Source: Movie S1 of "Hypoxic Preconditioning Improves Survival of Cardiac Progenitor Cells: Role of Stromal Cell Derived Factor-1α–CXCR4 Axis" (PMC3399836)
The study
The authors grow cardiac progenitor cells (CPCs) from pieces of heart of two-month-old wild-type male C57BL/6 mice, purify them with c-kit magnetic beads, and test how a period of low oxygen before transplantation affects them in culture and in infarcted mouse hearts.

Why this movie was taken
It is part of the basic description of the cultured cells, before the low-oxygen experiments. It shows cells derived from cultured cardiac explants. In these cultures a layer of fibroblast-like cells grows out of the attached explants, and small, round, phase-bright cells appear over it. No low-oxygen or drug treatment is mentioned for this movie. It is a single transmitted-light view (probably phase contrast) with no fluorescent marker described; colours carry no label information. Culture age, whether the cells had been c-kit sorted, magnification, frame interval and total duration are not stated; there is no scale bar or clock. Many frames in the file are repeats.

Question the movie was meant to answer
What behaviour, if any, do the explant-derived cells show over the recording, where in the field, and with what timing?

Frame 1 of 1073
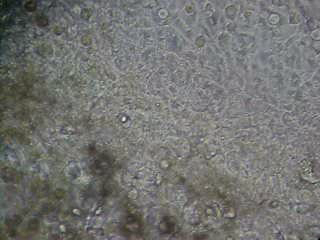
This culture is a wound-like outgrowth from adult mouse heart. In explant cultures generally, stromal cells leave the cut tissue, attach, divide and lay down matrix, and small round cells then collect loosely on top. The c-kit-positive progenitors are sought among those round cells, but shape alone cannot identify them, since blood-derived, dying or dividing cells also round up.

Here the outgrowth is already established. Flattened, elongated cells form a nearly continuous layer, their outlines clearest in the thinner sheet away from the dense material. Scattered round cells, some bright-rimmed, lie on or within the layer. The dark, blurred patches and clustered cells are probably thicker multilayers, explant remnants or debris, where overlapping material scatters light and hides cell borders.

The recording asks whether these cells do anything on their own: crawl, divide, detach or contract. Contraction would be the most telling, because it needs organised sarcomeres and cycling calcium, and gap junctions would let neighbours beat together. Fibroblasts would not twitch rhythmically by themselves, though they could be tugged passively by a beating neighbour, and surviving explant cardiomyocytes could also beat. A single frame shows no motion, so the culture's activity and the cells' identities remain open.

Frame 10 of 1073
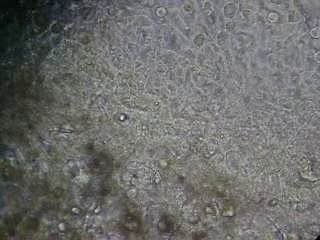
The outgrowth twitches. The layer at the dark margin and the sheet on the far side of the compact bright cell draw toward each other, spring back, pull together again at about frame 7 and are relaxed by frame 9. The two areas close by about a third of a round cell's width, while the tissue around the dark patches hardly moves. Neighbours pulled inward and then released fit active shortening. Sarcomeres driven by a brief rise in calcium are the likely motor, since stromal cells alone contract far more slowly and without such quick release.

The whole field also slides slightly one way, as a moved dish or camera would make it, but a rigid slide cannot bring two parts of the layer together. No cell visibly divides, detaches or crawls past another.

The darkening at one edge is probably uneven illumination, since the cells beneath it keep their places. Two pulls about six frames apart suggest a rhythm but do not yet prove one.

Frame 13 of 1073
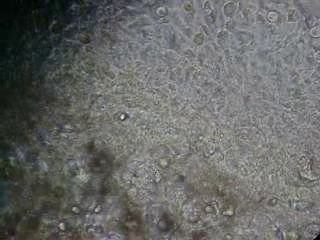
The outgrowth pulls again. From a relaxed state at frame 11, the shadowed margin and the opposite side of the sheet move toward each other at frame 13, in the same directions as at frame 7 and about six frames later. Repetition at the same place and spacing makes a spontaneous beat the best reading: some contractile cells are probably firing on their own and dragging the attached layer with them. The compact bright cell and border cells are carried along; they need not be the cells that contract.

An oval outline and a small body beside the compact cell fade as fine borders blur across the layer, so this is more likely lost focus or video detail than detachment. The shadow deepens over cells that stay in place, supporting uneven illumination over retraction of the sheet.

The round cells do not drift free, so they are probably resting on or attached to the stroma that moves beneath them.

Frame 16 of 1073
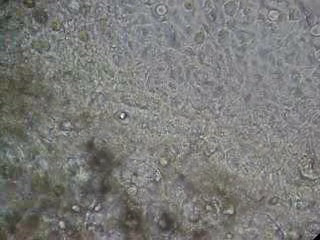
The outgrowth relaxes. The margin and the opposite side of the sheet, drawn together at frame 13, are nearly back in their resting places by frame 15. The quick recoil suggests that calcium is being cleared and that the matrix and flattened cells of the layer store enough elastic tension to spring back.

The layer also proves to extend into the area that was in shadow. As the shadow lifts, a continuous textured sheet with several round cells appears at that edge. Cells could not fill a gap this fast, so they were already there; the darkness was a lighting effect, not thick tissue or a retracting sheet. This margin is among the parts that move most with the pulls. The dark patches among the clustered cells stay dark and almost still, so they remain candidates for multilayers or explant remnants.

Round cells lie over much of the stroma. Whether any are progenitors, and which cells generate the force, remains open.

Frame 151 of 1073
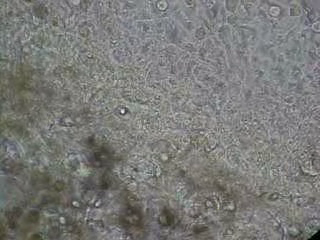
The outgrowth now beats with a clear rhythm: about 22 brief inward pulls, one roughly every six frames, each followed by a longer rest. The layer converges on an area of the thin sheet just beyond the compact bright cell, where shortening is strongest. The margin that was first in shadow moves most, by about a quarter of a round cell's width, and the far side of the sheet moves the opposite way. The two sides pull together with no delay that can be seen. Contractile cells spread through or beneath this part of the layer, coupled electrically or activated together, would explain that; a single twitching cell would not.

The border cell and the compact bright cell are both carried toward the sheet at each pull. The border cell's change between compact and drawn-out forms is slower than the beat, so it is probably focus or video detail and not the contraction itself.

The tissue around the dark patches and distant round cells move little. A slow slide of the whole field runs beneath the beat.

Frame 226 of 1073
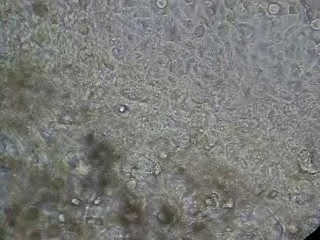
The outgrowth keeps beating, with about 12 more pulls at the same spacing of roughly six frames. The margin again moves inward and the opposite side of the sheet moves to meet it; both then return to the same resting places. Such a steady rhythm without any described stimulus points to spontaneous pacing, probably by a few cells whose membranes depolarise on their own, with gap junctions able to pass the signal on. The movie shows the movement, not the electrical signal or its source.

The border cell is a passenger. It and the compact bright cell are tugged toward the sheet with each pull, while the border cell's drawn-out or compact look changes more slowly. The bright pair deeper in the dense region keeps its spacing and moves only a little, so the force fades toward the dark patches.

Round cells stay attached through repeated tugging; none visibly detaches, divides or crawls. Riding on a beating layer does not show that they are contractile or progenitors.

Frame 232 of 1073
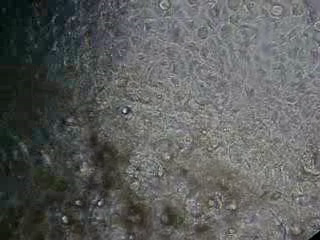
The outgrowth goes on beating as the shadow returns. One pull, at about frame 229, draws the margin and the opposite side of the sheet together and lets them go by frame 231, six frames after the previous one. The rhythm therefore does not pause as the light changes, and the movement does not follow the shadow's slow sweep.

The shadow does alter how cells look. The border cell becomes streaked, and round cells in the lit thin sheet gain sharper, relief-like edges, probably because a partly blocked beam lights the culture obliquely. These outline changes should not be read as shortening; the beat shows itself in the opposed displacement of two parts of the layer.

The whole field also slides sideways, shared by round cells and the bright pair in the dense region, probably from the dish or camera. The layer beneath the shadow has probably not changed, since visible landmarks keep their resting arrangement. None visibly divides, detaches or crawls.

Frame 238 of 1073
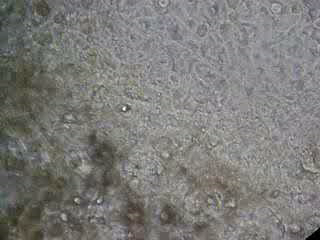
The outgrowth beats once more, at about frame 235 while the shadow is still deep, and is relaxed again by frame 237. The pull comes six frames after the last, so the rhythm continues undisturbed and belongs to the layer, not to the changing light.

As the shadow lifts abruptly, the border cell goes from streaked back to two compact bright bodies, most likely a pair of touching cells. Round cells deeper in the dense tissue lose their one-sided look at the same moment, as do the relief-like edges on the thin sheet. These changes follow the light and are best explained by it.

The uncovered layer is continuous, with rounded bodies on or in it, so the stroma had neither retracted nor detached. The field also shifts as one piece, which is probably dish or camera movement. Beneath that shared shift, the margin and the far side of the sheet still come together and part, as a layer being shortened from within would do.

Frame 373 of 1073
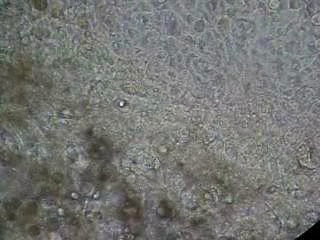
The outgrowth beats about 22 times, with pulls still roughly six frames apart. The same pattern repeats at every pull: the margin moves in, the far side of the sheet moves to meet it, and the area of sheet beyond the compact bright cell is squeezed between them. The repetition over the same ground suggests a fixed set of contractile cells and stable attachments, not crawling cells that would shift the pattern.

What those cells are remains unknown. Explant cardiomyocytes could survive in or under the layer. In cultures of adult mouse heart depleted of ordinary cardiomyocytes, unusual heart cells also begin beating on their own among fibroblast-like cells (PMC5264617).

The border cell becomes drawn-out, softens and becomes drawn-out again while that side stays lit. This is slower than the beat, so focus or video detail is likelier than its own shortening. The bright pair keeps nearly the same spacing, with a thin process or matrix strand between them. The stroma stays continuous, with no visible division or detachment.

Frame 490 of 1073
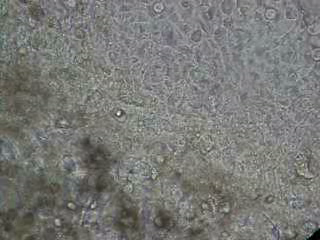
The outgrowth keeps its rhythm, with about 19 pulls in this interval. The margin and the far side of the sheet still come together and part, even while the whole field begins a slow one-way shift partway through. That shift is shared by round cells, the compact bright cell, the border cell and the dark patches, and is several times larger than each twitch; dish or stage movement is the likely cause. The beat is the small, reversing, opposed movement that remains on top of it.

The pulls look weaker in places, but this need not mean that the cells tire. Each pull is brief, and the available images sometimes miss its peak.

The bright pair in the dense tissue keeps its spacing, so little strain reaches that depth. A rounded body there darkens inside as cell outlines on the thin sheet sharpen, probably because the focal plane has moved through a thick culture. No division or detachment is visible, and the round cells stay in place on the stroma.

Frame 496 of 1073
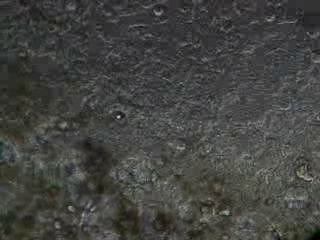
The outgrowth beats once as another shadow spreads, this time from the thin sheet toward the dense tissue. The margin and the far side of the sheet draw together at about frames 491–493 and have parted by frame 495. The pull looks small, but its peak probably falls between the available images and fine texture is being lost, so weaker force cannot be inferred.

Round cells on the sheet take on bright crescents on the same side, and stromal borders become short, roughly parallel ridges. Fibroblasts could not realign together this fast, so oblique light is probably exaggerating the relief of cells on or in a flatter layer. These shared outline changes are separate from the beat, in which two parts of the layer move in opposite directions.

The compact bright cell, round cells and bright pair also share a one-way shift, probably of the dish or camera. The border cell stays drawn-out with a darker lower edge. No division, detachment or retraction is visible.

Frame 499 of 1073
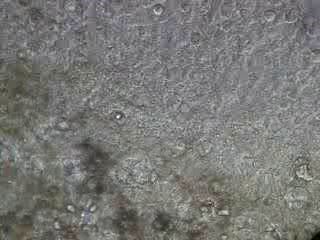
The outgrowth starts another pull as the light returns. The margin and the far side of the sheet are at rest at frame 497 and have begun to draw together by frame 499, about one beat after the pull at frames 491–493. The shadow therefore did not stop the rhythm. The movement is small and the image is still changing, so its timing, more than its size, identifies it as part of the beat.

The cells beneath the shadow prove unchanged. Round cells on the thin sheet go from one-sided crescents back to nearly complete bright rims at the same sites, and the parallel ridges give way to a fine, continuous texture. Fibroblasts could not align and then lose that alignment this quickly, so oblique light explains the change.

The border cell looks slightly more compact but keeps its darker lower edge. The deeper bright pair holds its spacing. A rounded profile within the dark patch becomes easier to see; it was faintly present before, so it is probably a cell or piece of tissue revealed by the light.

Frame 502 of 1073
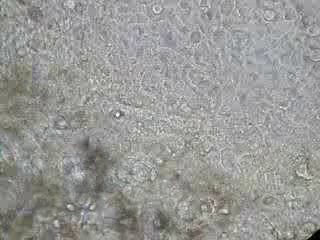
The outgrowth relaxes as full light returns. The margin and the far side of the sheet, partly drawn together at frame 499, have moved apart by frame 501. This is the release phase of a single beat, so no complete cycle fits into the interval.

The sheet that was in shadow proves intact and well populated. Round cells on it have fuller rims at the same sites, and more rounded and oval profiles stand out over both the stroma and the dense tissue. Cells could not arrive or round up this fast, so they were almost certainly there already, hidden by low contrast.

The border cell goes from a blurred streak to a more rounded outline with dark edges. This coincides with the brightening, so it need not mean that this cell shortened or recoiled. The bright pair keeps its spacing, which fits the small share of each pull that reaches the tissue around the dark patches.

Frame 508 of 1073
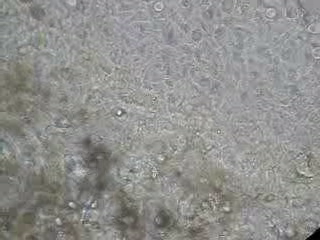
The outgrowth makes one more beat, pulling together at about frame 505 and relaxing by frame 507. The margin and the far side of the sheet approach and part while the field as a whole slides slowly one way. Movement of the dish or camera can explain the shared slide, but not opposite movement in two parts of the same layer. A small sideways swing in cells near the pull, such as the compact bright cell, is at least partly this beat.

The border cell flattens from a rounded profile into a drawn-out one with a dark lower edge and stays that way when the layer relaxes, so its shape is not following the contraction.

Stromal outlines and thick round-cell rims sharpen on the sheet, while a rounded body in the dense region gains a dark ring, suggesting refocusing. None of the cells followed here divides or detaches; the round cells remain attached as the layer beneath them is tugged.

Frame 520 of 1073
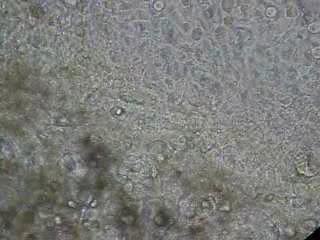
The outgrowth beats about twice, near frames 510 and 517, and is relaxed when the interval ends. The margin and the far side of the sheet come together each time and return to the same resting places. The compact bright cell is tugged sideways toward the sheet more than the deeper bright pair, which keeps its spacing. The border cell stays drawn-out with its dark lower edge through both pulls. A small one-way slide of the whole field continues early in the interval and is probably dish or camera movement.

The images also tell something about tissue depth. Round cells on the sheet and two rounded profiles in the dense region gain firmer outlines, while the dark-ringed body nearby blurs. Opposite changes in neighbouring cells suggest that focus is passing through cells stacked at different heights, which supports a multilayered outgrowth.

The strand between the paired cells sharpens too. It could be a cell process, matrix or debris, and it gives no evidence of tension. None of these cells visibly divides or detaches.

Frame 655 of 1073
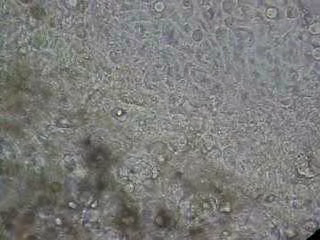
The outgrowth beats about 22 times, with the pulls still some six frames apart and both halves of the layer moving together in time. The compact bright cell shows the beat well: each pull carries it toward the centre of the thin sheet, not into the dense tissue, and each release lets it return. It moves about twice as far as the bright pair in the dense region, as expected if the force is generated in or under the sheet and fades toward the dark patches.

That the same resting arrangement returns after every pull shows that the layer is elastic and firmly anchored. Matrix and cell attachments probably store the strain and restore the shape.

The dense tissue reveals more of its structure. A clump beside the largest dark patch gains a firmer, scalloped margin, probably a mound of rounded cells raised above the stroma. It was faintly outlined before and keeps its place, so focus is likelier than new aggregation. The border cell's outline changes more slowly than the beat. No followed cell divides or detaches.

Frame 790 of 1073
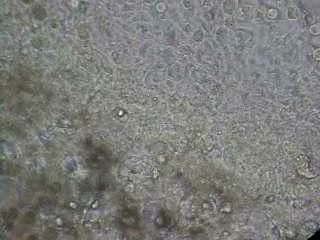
The outgrowth adds about 22 more beats with no clear loss of rhythm. The compact bright cell's repeated excursions belong to this beat: it is drawn toward the centre of the thin sheet at every pull and released, while the deeper bright pair moves about half as far. The largest movement lies at the margin first seen in shadow, and the far side of the sheet comes the opposite way to meet it. The tissue shortens between them, so the moving cells are mostly being dragged. Fibroblasts can carry signals between separated heart muscle cells in patterned cultures (PMC3123623), but whether they do so here is unknown.

The clump's scalloped margin softens by the end without its cells dispersing, supporting a focus change and not remodelling. Two tiny ringed bodies show over the stroma, probably debris or small cells, since no parent cell is seen dividing. The border cell stays drawn-out, giving no sign of shortening by itself; round cells remain on the sheet.

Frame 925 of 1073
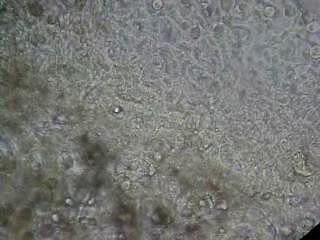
The outgrowth beats about 21 times more, and the spacing lengthens at most slightly, staying close to six frames. The compact bright cell's back-and-forth excursions follow this rhythm. Round cells far out on the thin sheet move much less with each pull, while a slow slide carries the whole field, so the beat and the camera or dish movement can be told apart. A small drift in timing would suit a living pacemaker, whose interval depends on how quickly its membrane currents recover.

The border cell stays drawn-out for most of the interval, then becomes shorter and darker on one side as the adjoining edge of the field darkens. Changed light or focus explains this better than shortening, because the beat continues before and after without such a change.

On the sheet, elongated stromal borders and a spindle-shaped profile sharpen while the tiny ringed bodies fade, probably because focus has moved between loose particles and the stroma. The round cells keep their places; none visibly divides or detaches.

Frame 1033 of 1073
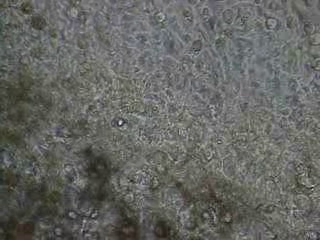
The outgrowth beats about 18 times, right through the largest displacement so far. Partway through, the whole field makes one quick step, swings part of the way back and settles. The compact bright cell, the bright pair and distant round cells all take part, and the dark edge of the microscope's field slips out of view, so the camera probably moved relative to the optics. The step is much larger than a twitch and happens once; the pulls before and after it keep their place and spacing. The culture's rhythm was therefore not reset by the disturbance in any way that can be seen.

The pair keeps its spacing within jitter, and the streaked border cell only softens. The light dips soon after the step and again at the end, when the compact bright cell gains a dark ring and round cells darken on one side, probably from lighting or focus. At the last moment the margin and the far side of the sheet are drawn together in another pull. The stroma stays continuous, with no visible division or detachment.

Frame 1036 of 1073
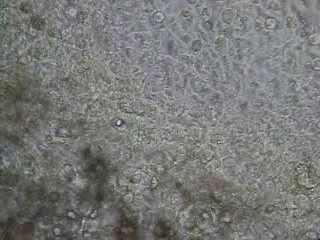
The outgrowth relaxes from a beat. The margin and the far side of the sheet, drawn together at frame 1033, are back in their resting places by frame 1035. The compact bright cell's slight shift is part of this release, added to a small movement shared by the field. The interval is too short to hold the next pull.

As the light returns, the round cells on the thin sheet that had darkened on one side regain more even rims at the same sites, and an oval cell among them loses its bright lower edge. That reversal favours oblique light over cells changing shape. The compact bright cell keeps part of its dark ring despite the brighter field, so its ring probably owes more to focus or video detail.

The pair keeps its spacing and the border cell stays streaked through the release, again showing that its outline is not a measure of contraction. The stroma remains continuous, with no visible division or detachment.

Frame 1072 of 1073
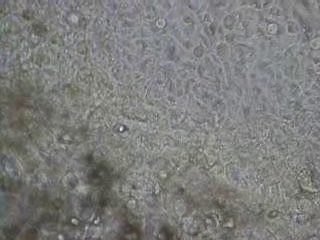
The outgrowth ends the recording still beating, with six clear pulls about six frames apart, the last near frame 1069. At each one the margin and the far side of the sheet draw together by about a third of a round cell's width and then relax for a longer time. A steady one-way drift of the whole field runs beneath these pulls; it carries near and distant cells alike, so the stage or camera is its likely source. The bright pair keeps its spacing.

An oval, ringed body becomes clear at the edge of the dense tissue, probably a cell or tissue fragment brought into view and focus. The border cell fades with fine texture around it. The stroma stays continuous, and no followed cell divides or detaches.

The movie therefore shows an attached, multilayered culture in which part of the layer contracts rhythmically and together. The beat implies working contractile cells, probably of heart muscle type. It does not show whether they are surviving cardiomyocytes or cells that matured in culture, and progenitor identity is untested here.

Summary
Adult heart explants seed a wound-like outgrowth. In such cultures generally, stromal cells spread, attach and lay down matrix, and loosely held round cells collect on top. Heart muscle cells, if present, can beat through calcium-driven sarcomeres and pull on this layer.

Here the outgrowth was established from frame 1, with a thin, nearly continuous stroma grading into dense, probably multilayered tissue, and round cells across both. Part of the layer beat throughout, about 174 times, with one brief pull roughly every six frames and a longer rest between. At each pull, the margin first seen in shadow and the opposite side of the thin sheet moved toward each other, converging just beyond the compact bright cell. The beat continued through shadows (about 232 and 496) and a camera-like step (965–975). Slower drifts were shared by the whole field. The border cell's outline changes were slower than the beat and followed light, focus or video detail. No followed cell visibly divided, detached or migrated.

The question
The explant-derived culture beats spontaneously; no stimulus is described. The movement is small: the margin moves about a quarter of a round cell's width, the compact bright cell less, and tissue around the dark patches and distant round cells least. Its opposite directions on the two sides, with a common point of convergence, rule out simple dish or camera movement. Both sides pull with no visible delay, so their contractile cells are probably coupled or activated together, though some of the moving cells are only dragged. The rhythm runs from the first frames to the last, with a spacing of about 6.0–6.3 frames as sampled. There is no clock, so beats per minute cannot be given, and a faster rhythm sampled too sparsely cannot be strictly excluded. The movie does not identify the beating cells or show that the round cells contract.

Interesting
1. Shortening is strongest in the thin sheet, not around the dark patches that look most like explant remnants. The contraction pattern is secure; its source is not. Surviving explant muscle may lie in or under the sheet, or cells may have begun beating in culture. Adult mouse heart contains unusual cells that start beating within days (PMC5264617), whereas one group saw beating cardiospheres from neonatal but not adult mouse explants, and others have blamed shed muscle fragments in neonatal cultures (PMC3666231). Genetic labelling of cardiomyocytes before culture, then troponin and c-kit staining of the filmed area, would separate these.

2. The two sides pull together across many cells. Gap junctions may link the muscle cells directly or through fibroblasts, which can carry signals between heart muscle cells (PMC3123623). Timed calcium imaging, with a gap-junction blocker and a myosin inhibitor applied separately, would tell electrical coupling from passive tugging. My confidence in the synchrony is high, in its mechanism low.

3. Round cells on the same thin sheet differ persistently: some keep bright rims while a neighbour stays grey. They may differ in height, attachment, viability or type. A scalloped clump beside the dark patch is probably a mound of rounded cells, perhaps an early cardiosphere-like cluster, shed tissue or dying cells. A focal series with viability, c-kit, CD45 and fibroblast markers would help.

